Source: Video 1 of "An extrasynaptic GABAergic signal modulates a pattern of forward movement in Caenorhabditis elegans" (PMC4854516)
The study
The authors ask how GABA-releasing head motor neurons (RME) and other head motor neurons influence head bending while worms crawl. They use laser ablation of neurons, mutants, calcium imaging and optogenetics, and measure head bending from the curvature of the first 18% or so of the body.

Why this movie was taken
It is the unmanipulated wild-type reference for videos of ablated and mutant worms. According to the methods, a well-fed adult hermaphrodite is placed on an NGM agar plate without food, left for 2 min, then filmed on a single-worm tracker with a moving stage. Illumination is an infrared LED ring, so the worm looks bright on a dark background; there is no fluorescent marker and brightness reports no neural activity. Single panel; the head is at the right end at the start. The camera ran at 30 Hz with every sixth frame saved (about 0.2 s apart if this file keeps that rate, which is not stated). No clock or scale bar.

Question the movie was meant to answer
How does an intact wild-type worm move on agar, and how far does its head bend from side to side?

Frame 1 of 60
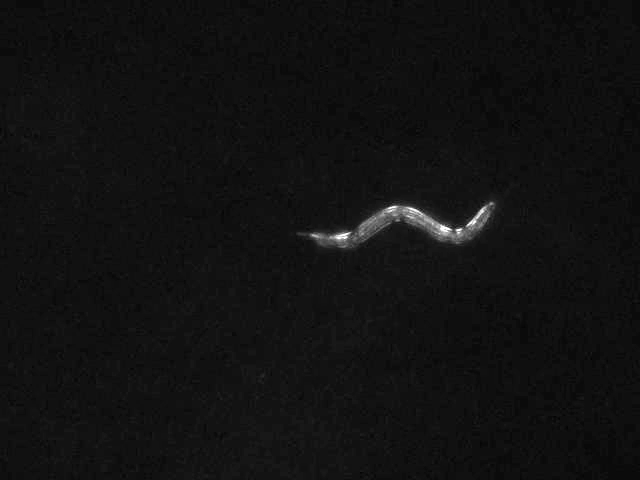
The intact worm is holding a posture that fits sinusoidal crawling, with alternating bends from head to tail. On agar, C. elegans lies on its side, so these are dorsal-ventral bends: body-wall muscle shortens on the concave flank while the opposite muscle lengthens, working against a pressurised, elastic body and cuticle. In other work, cholinergic motor neurons drive contraction and GABAergic D neurons relax the opposing trunk muscle. During forward crawling, bends begin at the head and pass tailward, partly because B-type motor neurons sense the bend in front of them; the agar resists sideways slip, turning the wave into thrust. The head has its own motor neurons in the nerve ring, including cholinergic SMD and RMD and the four GABAergic RMEs. The study asks whether RME inhibition helps set how far the head swings, and this animal supplies the normal range.

Here the trunk carries three alternating bends, near the tapered tail, at mid-body and just behind the head, so muscle is probably contracting on opposite sides in neighbouring regions. The neck is flexed and the nose points well off the body's long axis, but it is not curled back. A single posture cannot show the direction of travel, whether this bend is growing or relaxing, or which side is ventral.

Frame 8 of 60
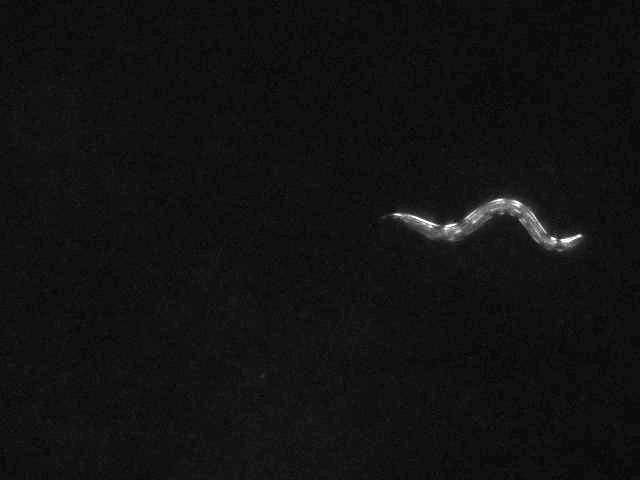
The worm is crawling forward, and its head is starting each body bend. The nose swings from one flank to the other, pointing almost straight across the line of travel about halfway through the interval, when the head has turned roughly 110 degrees from the body behind it. The tip then reverses first, and by the end the head is already bent about 55 degrees the other way. The bend made by the large swing now lies in the front half of the trunk, while the bend that sat just behind the head has reached the rear. The bends stay almost in place as the body slides through them by a little over 40% of its length, so the agar allows little side slip.

Underneath, head motor neurons are probably exciting dorsal and ventral muscle alternately, with B-type neurons relaying each bend tailward. The head swing is large but ends without curling back. RME inhibition could help end it, although stretch feedback or muscle and cuticle stiffness could too. The head takes a little over four frames to pass from one reversal to the next, so if frames are 0.2 s apart a full head cycle takes about 1.7 s.

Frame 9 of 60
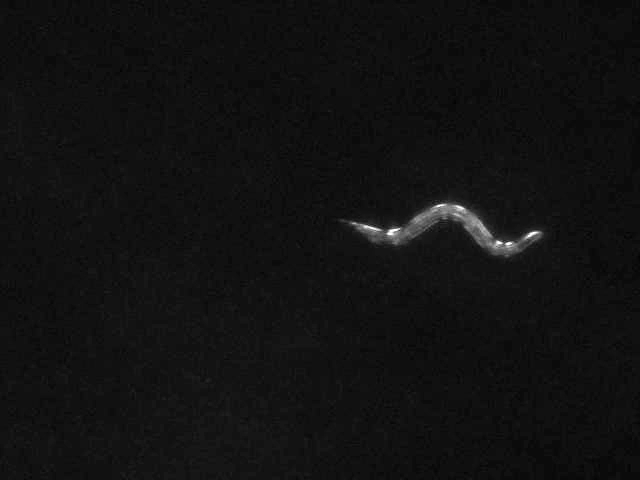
The worm keeps crawling forward and is deepening the head bend whose start the last note described. Relative to the body, each bend moves tailward: the one just behind the nose now lies farther back in the neck, the opposite bend is nearer mid-body, and the rear one is closer to the tail. The whole animal's backward jump is the stage recentering, because the agar texture moves with it.

The nose slants more steeply toward the concave side, so muscle on that flank is probably still shortening, driven by cholinergic head motor neurons, while the opposite muscle lengthens. The very tip looks slightly levelled, which could be the first sign of the next turn, but one frame cannot settle it.

The bends slip back by roughly a seventh of a wavelength as the body advances about 7% of its length, close to the pace of the previous interval. Nothing here separates RME inhibition from stretch feedback or body stiffness as the limit on the swing.

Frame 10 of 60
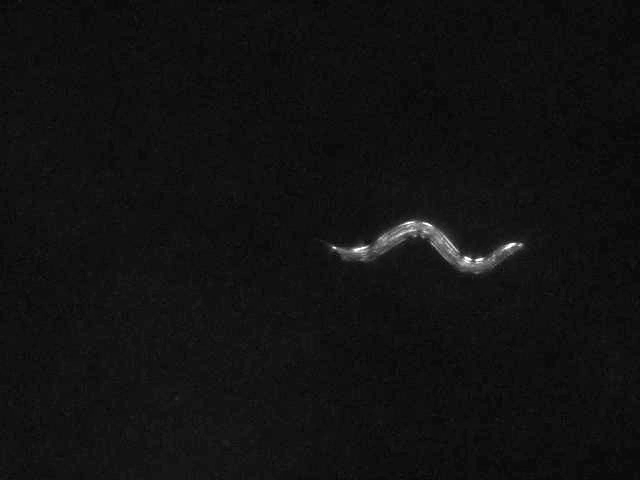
The worm is ending this head bend and probably starting the opposite one at the tip, while the trunk keeps carrying the older bends tailward. The nose no longer steepens: its tip lies closer to the line of travel while the neck behind it still slants, which strengthens the hint of a turn in the last note. Muscle drive at the tip is therefore probably switching flanks before the neck relaxes, as expected if head motor neurons start each bend.

Measured from the nose, all three bends slip back by about an eighth of a wavelength, with little change in depth. Successive body regions thus take over the same curvature, which fits B-type neurons relaying it, though passive mechanics may help. The whole-field shift is again probably the stage.

The head turns back from a moderate angle, less than the near-crosswise swing described earlier, so normal swings may vary, although a brief peak could fall between frames. RME inhibition could contribute to this turn, but posture alone cannot show it.

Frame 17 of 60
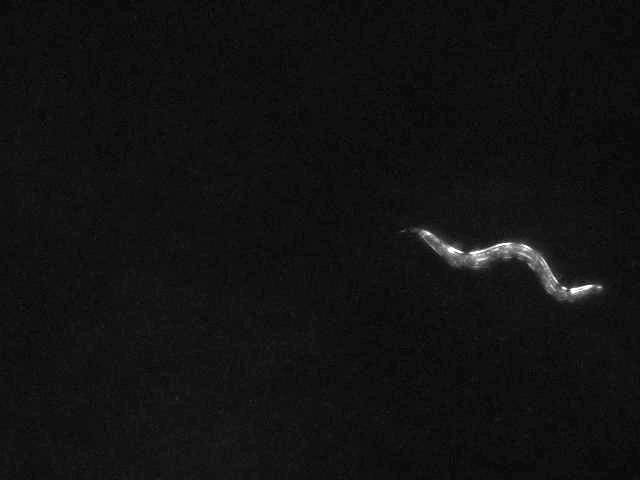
The worm keeps crawling forward and runs the head through most of a cycle. The turn suspected earlier is confirmed: the tip bends toward the opposite flank first and the neck follows, until the nose points nearly across the line of travel. Within about two frames the tip kinks back while the neck is still steep. Head motor neurons are therefore probably switching drive at the tip while neck muscle is still holding the old bend. RME inhibition could help end the swing short of a curl, but posture alone cannot show it.

The bend that lay just behind the head stays fixed on the agar while about 40% of the body slides past, leaving it in the rear trunk, again showing little side slip. After seven frames the head is still about one frame short of its starting phase, so a cycle lasts about eight frames, or 1.6 s at 0.2 s per frame.

The large swing, about 100 degrees, repeats on the same flank as before, opposite moderate ones of 65 to 80 degrees, and the track veers that way. Uneven dorsal-ventral drive probably steers the worm, so normal bending need not be symmetric.

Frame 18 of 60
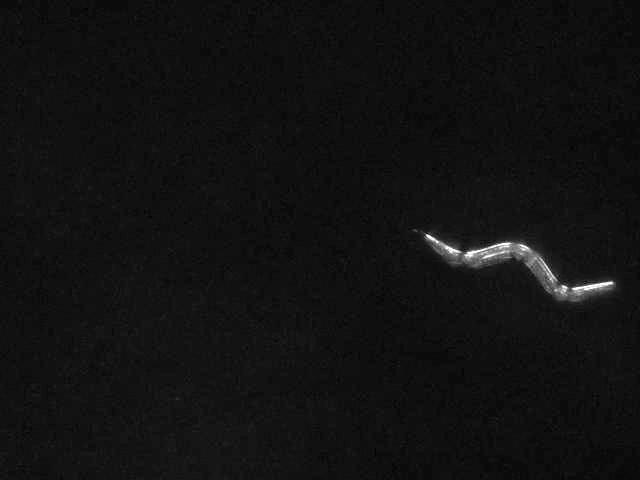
The worm is crawling straight forward and handing its newest head bend to the neck, with no sign of a fresh bend at the tip yet. The sharp kink that formed near the nose stays in place on the agar while about an eighth of a wavelength of body slides through it, so it now lies farther back in the neck, with a longer stretch of head in front. The two older bends also hold their places and the tail follows the same track, so the worm moves about 5% of its length with almost no side slip.

The head in front of the kink is nearly straight and its slant has hardly changed, so dorsal and ventral muscle there are probably close to balanced, while muscle on the concave side of the neck still holds the bend. B-type neurons may sustain that hold as it passes tailward, although passive mechanics could contribute. This swing so far looks moderate. A straight head fits RME restraint, but equally a simple pause between opposite excitatory drives.

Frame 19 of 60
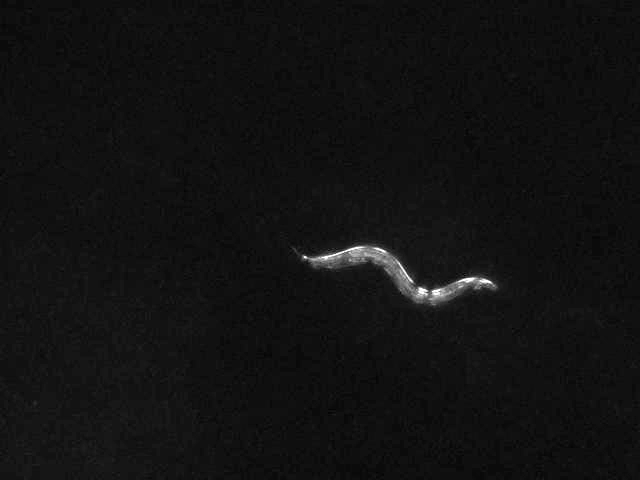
The worm has started the next head bend, so the straight head in the last note was a brief phase between opposite bends. The front tenth of the body now curls over toward the other flank, while the neck behind it still slants the old way and is slightly steeper than before. Cholinergic drive at the tip has therefore probably switched flanks while the neck still holds or finishes the earlier contraction, the same tip-first order seen before.

The finished swing stayed moderate, and the new one heads toward the flank of the earlier large swings, which fits the uneven pattern noted earlier.

Relative to the nose, the older bends slip tailward by about a ninth of body length, roughly double the previous step, with little loss of depth. The agar texture confirms that the stage moved and that the worm slid forward along its own track by this amount, with side slip of about 1% of its length or less. The step is most simply two normal ones with a frame unsaved while the stage moved, although a brief speed-up is possible. RME could help relax muscle on the old side, but posture cannot show it.

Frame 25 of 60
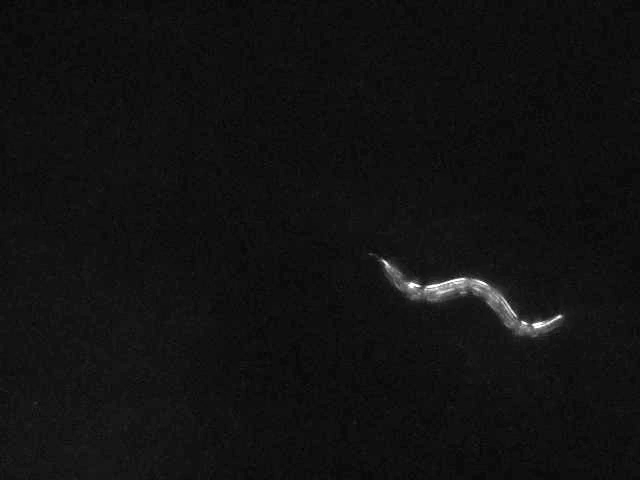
The worm keeps crawling forward and completes another large head swing on the favoured flank. The curl just beginning in the last note deepens for about two frames until the nose points almost straight across the line of travel; over the next two, the tip bends back while the neck stays steep. The turn back then lengthens into a nearly straight head that slants the other way and stands at close to a right angle to the still-steep neck. Head motor neurons are therefore probably exciting the new flank before neck muscle releases the old one. RME inhibition may help stop the swing short of a coil, though stretch feedback or stiffness could do so too.

The trunk bends stay nearly fixed on the agar as close to 40% of the body slides through, one passing from just ahead of mid-body to the rear. The average advance is back to the usual 6% or so per frame, so the double step was not sustained. The tip's turn back comes about eight saved frames after the last one, supporting a steady rhythm.

The path veers slightly further toward the favoured flank, yet this pair of swings is nearly equal (about 105 and 95 degrees), so unequal swing depth alone may not explain the steering.

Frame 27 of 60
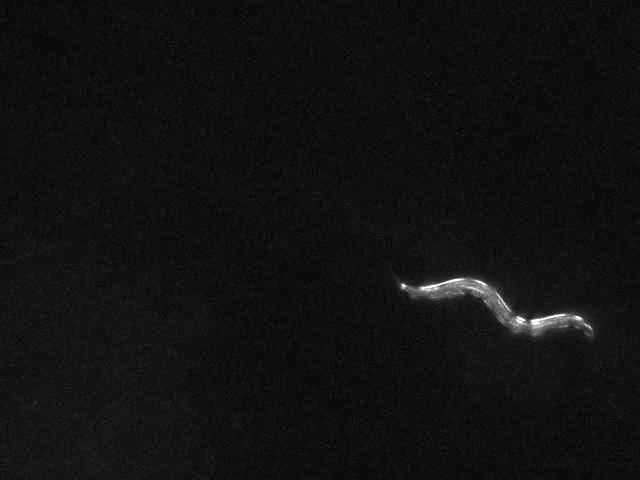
The worm has begun its next head bend toward the favoured flank while still crawling forward. The nearly straight head first levels at the nose, then within one more frame the tip hooks steeply over, while the neck behind it keeps its old slant. Cholinergic head motor neurons such as SMD and RMD have therefore probably switched drive to muscle on the new side, and the neck has not yet followed. This onset comes seven to eight saved frames after the last one on the same flank, or eight to nine if one went unsaved at the earlier double step, so the rhythm is holding.

The two main trunk bends keep their places on the agar as about 15% of the body slides through, and the rearmost bend runs out at the tail. B-type neurons probably pass curvature back, with help from the track itself.

The nose is steep but not yet crosswise, and nothing shows it stopping, so this is the rising phase, when excitation probably outweighs any RME restraint.

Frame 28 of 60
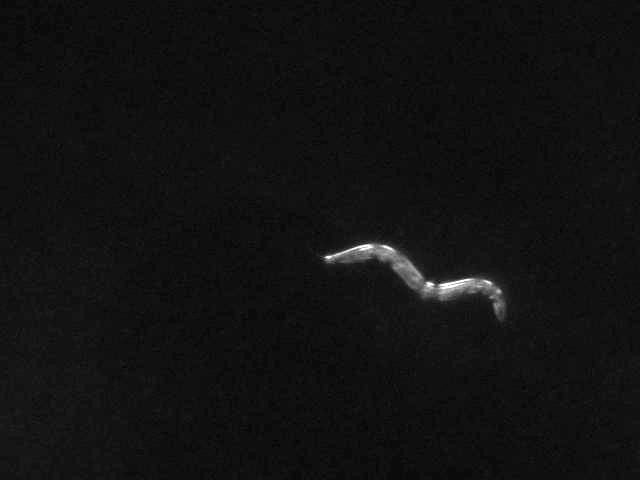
The worm carries the new head bend to nearly full depth while still crawling forward. The head, only hooked at its tip a frame ago, now stands at roughly a right angle to the neck behind it. A longer stretch of body has joined the turn, and the bend's apex has moved back from the nose. Muscle on the favoured flank has therefore probably shortened along more of the head, with SMD and RMD likely drivers, while the opposite muscle lengthens.

In front of the bend the head is almost straight, with no backward kink at the tip. Curvature may have stopped growing there, but the turn back has not begun, so the timing of any RME inhibition remains open.

The older bends keep their spacing while the tail and nose each advance about 8% of body length past them. The agar texture moves with the whole-field jump, so that is the stage, and side slip stays small. The swing is large, but the opposite one just before it was nearly as deep, so the asymmetry is small in this cycle.

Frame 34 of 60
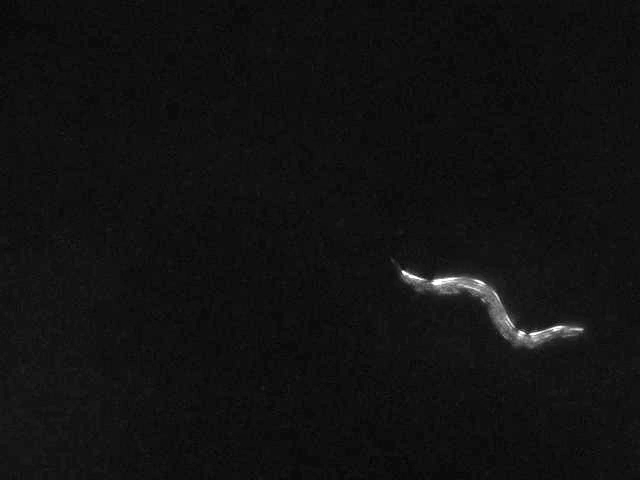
The worm ends the large swing and throws its head to the other flank while still crawling forward. The near-crosswise head first lengthens for about a frame, then its tip kinks back while the neck stays steep. Over the next two or three frames the kink grows into a straight head slanting the other way. Head motor neurons have therefore probably switched flanks at the tip, with B-type neurons helping maintain the old bend as it moves into the trunk. By the end the nose is levelling, the first sign of the next turn, about eight frames after the previous such sign, so the cycle length is steady.

The main bends hold their places on the agar as nearly 40% of the body slides through, and the rearmost runs out at the tail.

Measured against the neck, both recent head turns are near a right angle (about 105 and 97 degrees), whereas the first cycles paired turns of 100 degrees or more with ones of about 65 to 80. The two flanks have therefore become more equal. RME may help keep both short of coiling, but posture cannot separate this from stretch feedback or stiffness.

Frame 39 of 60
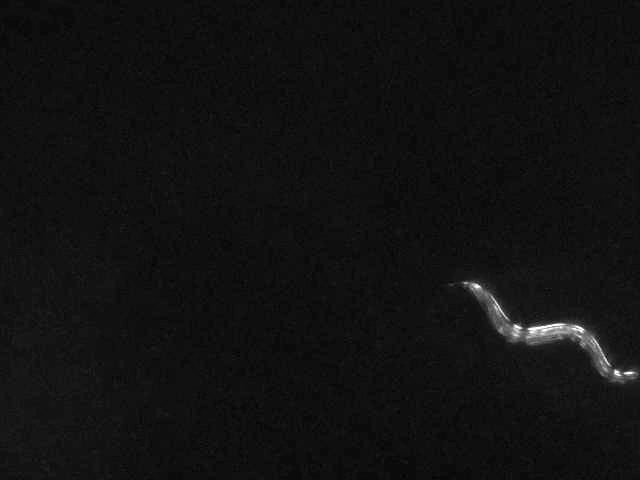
The worm keeps crawling forward and completes another swing to the favoured flank, then starts the opposite bend. The levelled nose hooks over within one frame and by the next the front of the head has turned about 80 degrees from the neck, so muscle on that flank has probably shortened quickly under SMD and RMD drive. The head then straightens while still slanting that way for about a frame, before its tip kinks sharply back with the neck still steep. This kink comes about eight frames after the last one, so the steady rhythm persists.

The bend that lay in the neck stays almost fixed on the agar and ends just behind mid-body, as about a third of the body slides past it without losing shape.

The brief straight phase could be when RME inhibition curbs the old contraction, but drive may simply be switching flanks, with stretch feedback or stiffness helping. The nose reaches the edge of view, so the depth of the new bend is uncertain.

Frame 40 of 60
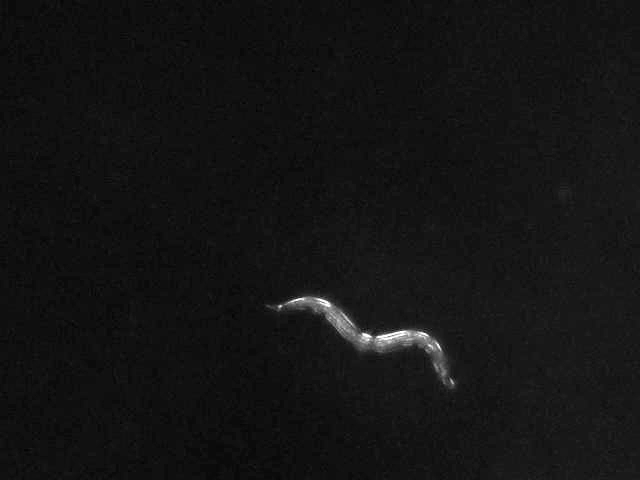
The worm has almost certainly kept crawling forward and run through most of a head cycle between these two saved frames. Each bend seems to lie about a tenth of body length closer to the head, and the nose kink is gone, which at first sight suggests a reversal. The agar texture rules that out: once its shift with the stage is followed, the whole body has slid forward along its own track by nearly 40% of its length. That is close to one wavelength, so each bend has been replaced by the next one behind the nose and the new posture resembles one slightly earlier in the cycle.

Such an advance equals about six normal steps, far too much for 0.2 s, so frames are probably missing around the stage movement. The head is again nearly straight and slants toward the favoured flank, the phase just before its tip usually kinks back. At least one head swing to each side, with its SMD and RMD drive, probably went unrecorded.

The worm followed its track with a side slip of only about 2% of body length, so B-type neurons and the track were probably still carrying the wave tailward. Nothing here calls for command interneurons such as AVA to have switched the body to backward crawling, and the lost kink says nothing about RME.

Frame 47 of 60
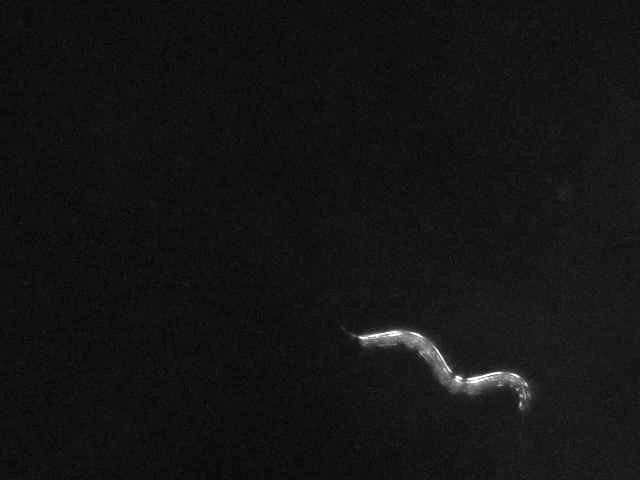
The worm is crawling forward and takes its head to one flank and back. The head kink reappears within a frame and grows into a straight, reversed head standing close to a right angle to the neck. The nose then levels, and over the last two frames it curls toward the favoured flank until it stands crosswise, turned about 105 degrees from the neck. SMD and RMD have probably driven each flank in turn, tip first.

The nose levels eleven saved frames after its last recorded equivalent, but about five or six more intervals went unrecorded before frame 40. The total is about sixteen, or two ordinary cycles of about eight, so the head rhythm probably ran on without delay.

The main bends stay nearly fixed on the agar as about 40% of the body slides through, consistent with sustained B-type drive and little side slip. The crosswise head has not coiled, and its turn back is not yet visible, so RME's contribution remains unresolved.

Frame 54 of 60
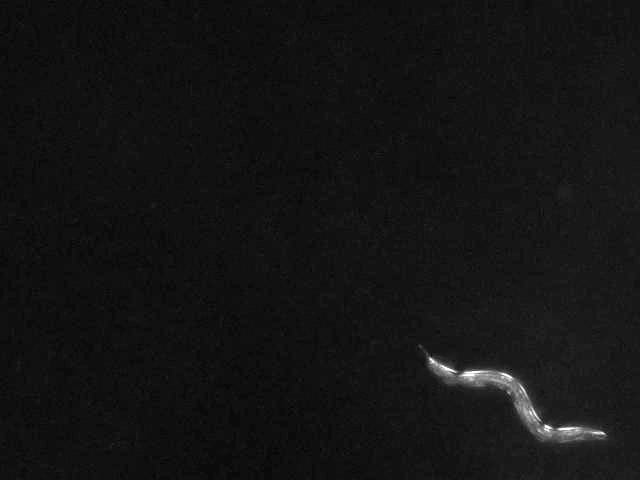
The worm ends the swing to the favoured flank and makes the opposite one while crawling steadily forward. The tip, slightly hooked past crosswise, uncurls within a frame, and the head lengthens straight for about another. The tip is then kinked sharply back while the neck stays steep. Tip muscle on the old side therefore probably relaxes before drive from SMD and RMD appears on the new one. That order fits RME inhibition, but fading excitation, stretch feedback or elastic recoil would look the same.

The kink grows into a nearly straight head at about a right angle to the neck, as in the last cycle, so the two flanks remain close to equal (about 105 and 90 degrees). The nose is now levelling, eight to nine frames after its last equivalent, so the rhythm is steady.

The two trunk bends stay almost fixed on the agar as over a third of the body slides through, and the rearmost runs out at the tail, consistent with sustained B-type drive and little side slip.

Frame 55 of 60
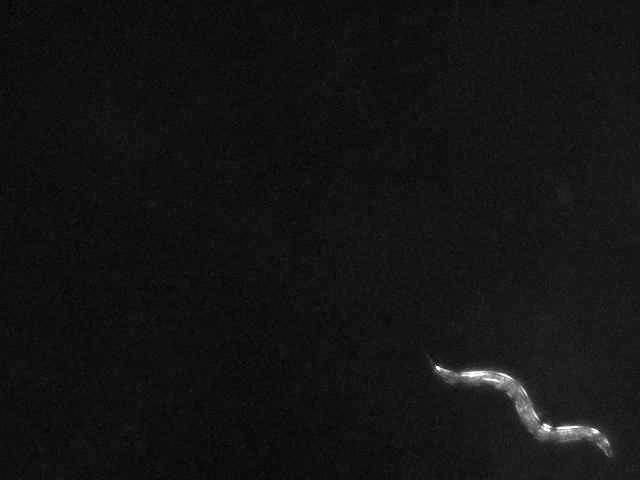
The worm starts its next head bend toward the favoured flank while crawling forward, so the levelling in the last note was indeed the first sign of this turn. Within one frame the front tenth or so of the body hooks over to about 60 degrees from the head region behind it. SMD and RMD have therefore probably switched drive quickly to muscle on that flank at the tip. The sharp opposite bend in the neck keeps its depth, so head and neck are bent in opposite directions at once, repeating the tip-first order.

The neck and trunk bends stay fixed on the agar as roughly 5–8% of the body slides through, and the rearmost bend shortens toward the tail, as expected if B-type neurons and the track sustain each bend.

The hook comes about nine frames after its last equivalent, so the rhythm holds. The swing is still rising, so this step cannot show whether RME inhibition limits it.

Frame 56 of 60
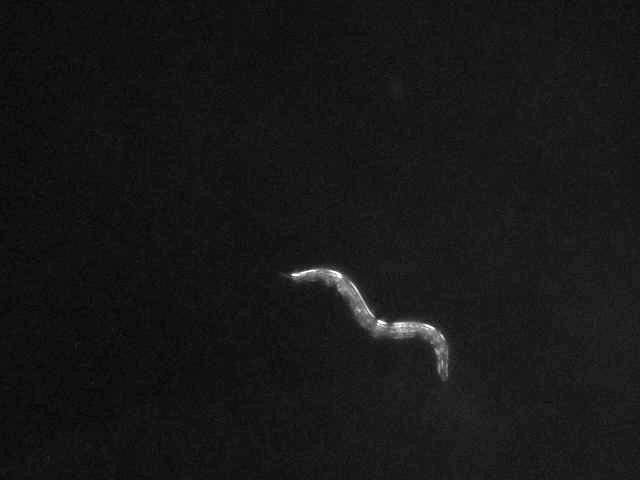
The worm brings the new head bend to about a right angle while crawling steadily forward. Last frame only the tip was hooked over, at about 60 degrees. Now roughly the front fifth of the body has turned, so muscle on the favoured flank has probably shortened along more of the head, with SMD and RMD still the likely drivers.

The front of the head is nearly straight, with no kink back at the tip. Dorsal and ventral muscle there are probably close to balanced, the same brief phase seen at this point in earlier cycles. RME inhibition could be curbing the contraction, but fading excitation, stretch feedback or stiffness would look alike.

After allowing for the stage jump, the bends keep their places and depth as about 12% of body length slides through. The former neck bend now lies near mid-body, and the small rearmost bend has run out at the tail, consistent with B-type drive in an established track. This step is larger than the last, from a brief speed-up or uneven frame spacing.

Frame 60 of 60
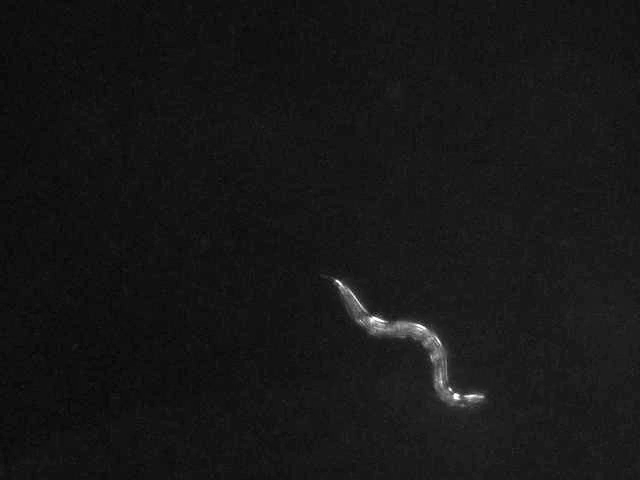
The worm ends the large swing to the favoured flank and makes an equally deep one to the other side while crawling steadily forward. The head first lengthens straight for a frame, the tip then kinks back while the neck stays steep, and within two more frames roughly the front sixth of the body lies at or just past a right angle to the neck. SMD and RMD drive has therefore probably switched flanks at the tip, about eight saved frames after its last equivalent, or nine if one went unsaved at the double step to frame 56, so the rhythm holds.

The two swings of this cycle each turn the head a little over 90 degrees, so the path can bend toward one flank without an obvious difference in swing depth.

About a fifth of the body slides through nearly fixed trunk bends, and the rearmost runs out at the tail, so the faster step at frame 56 did not last.

The intact head again bends strongly without coiling. RME inhibition may set that limit, but excitation, stretch feedback and stiffness cannot be excluded without comparison with ablated worms.

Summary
The worm crawls by alternately shortening dorsal and ventral muscle in the head and passing each bend tailward. SMD and RMD probably drive the head swings, with RME perhaps limiting them, while B-type neurons and passive mechanics probably sustain the bends in the trunk; none of these neurons is visible.

Crawling is forward throughout. The body slides about 6% of its length per frame through trunk bends that stay nearly fixed on the agar. Each new bend starts at the tip while the neck holds the old one. A head cycle takes about eight frames (1.6 s at 0.2 s per frame) from start to end. The saved frames are not evenly spaced. Between frames 39 and 40 the agar texture shows the worm nearly 40% of its length farther forward, about six normal steps, so the bends only appear to jump headward. Double steps at frames 19 and 56 probably each hide one more missing frame. The movie therefore covers roughly 13 s. The heading gradually turns toward one flank.

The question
The movie answers the descriptive question well for one animal. An intact worm crawls forward in a regular sinusoidal wave, with side slip of about 1–2% of body length or less even across the stage movements. The head swings strongly to both sides: about 80 to 113 degrees from the body behind it on one flank (frames 5, 21, 28, 36, 47) and about 65 to 97 degrees on the other (frames 18, 25, 33, 44, 60). It never coils back.

The movie cannot show whether RME sets the limit. In the study's companion movies, one animal each, the turn from near the nose to 18% of the body averages about 52 degrees with RMED and RMEV ablated and 27 degrees with SMD ablated, against 42 degrees here. That direction fits RME restraining and SMD driving the head, but single animals cannot establish it, and this measure is only close to the study's own. Brief peaks may also fall between saved frames.

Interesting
The worm's path curves toward one flank: its heading turns by about 35 degrees over the movie. In the first cycles swings to that flank were clearly deeper (100 degrees or more against 65 to 80), but from about frame 25 the two sides are nearly equal while the turning continues. I am confident of the turn and of the early inequality, but not that one causes the other. In other work, ablating SMDD or SMDV makes worms circle ventrally or dorsally (PMC6010301), so biased SMD drive is one candidate. Tracking many worms of known dorsal-ventral orientation, alongside SMD calcium imaging, would test this.

The head often straightens briefly before its tip kinks the other way (frames 18, 29, 37, 49, 57). This could be a moment of balanced drive or of RME-mediated relaxation. A model in which stretch feedback switches the active muscle once a threshold is reached (PMC8560089) could also end a swing. I am fairly sure of the sequence and unsure of the mechanism. Faster filming with RME and head-muscle calcium imaging, then RME silencing, would test it.

The rhythm stays close to eight frames per cycle, and even the gap before frame 40 fits two ordinary cycles. An oscillator this regular suits measuring a change in swing size separately from a change in rate. Comparing both in time-stamped movies of intact and RME-ablated worms would show whether RME alters swing depth alone.

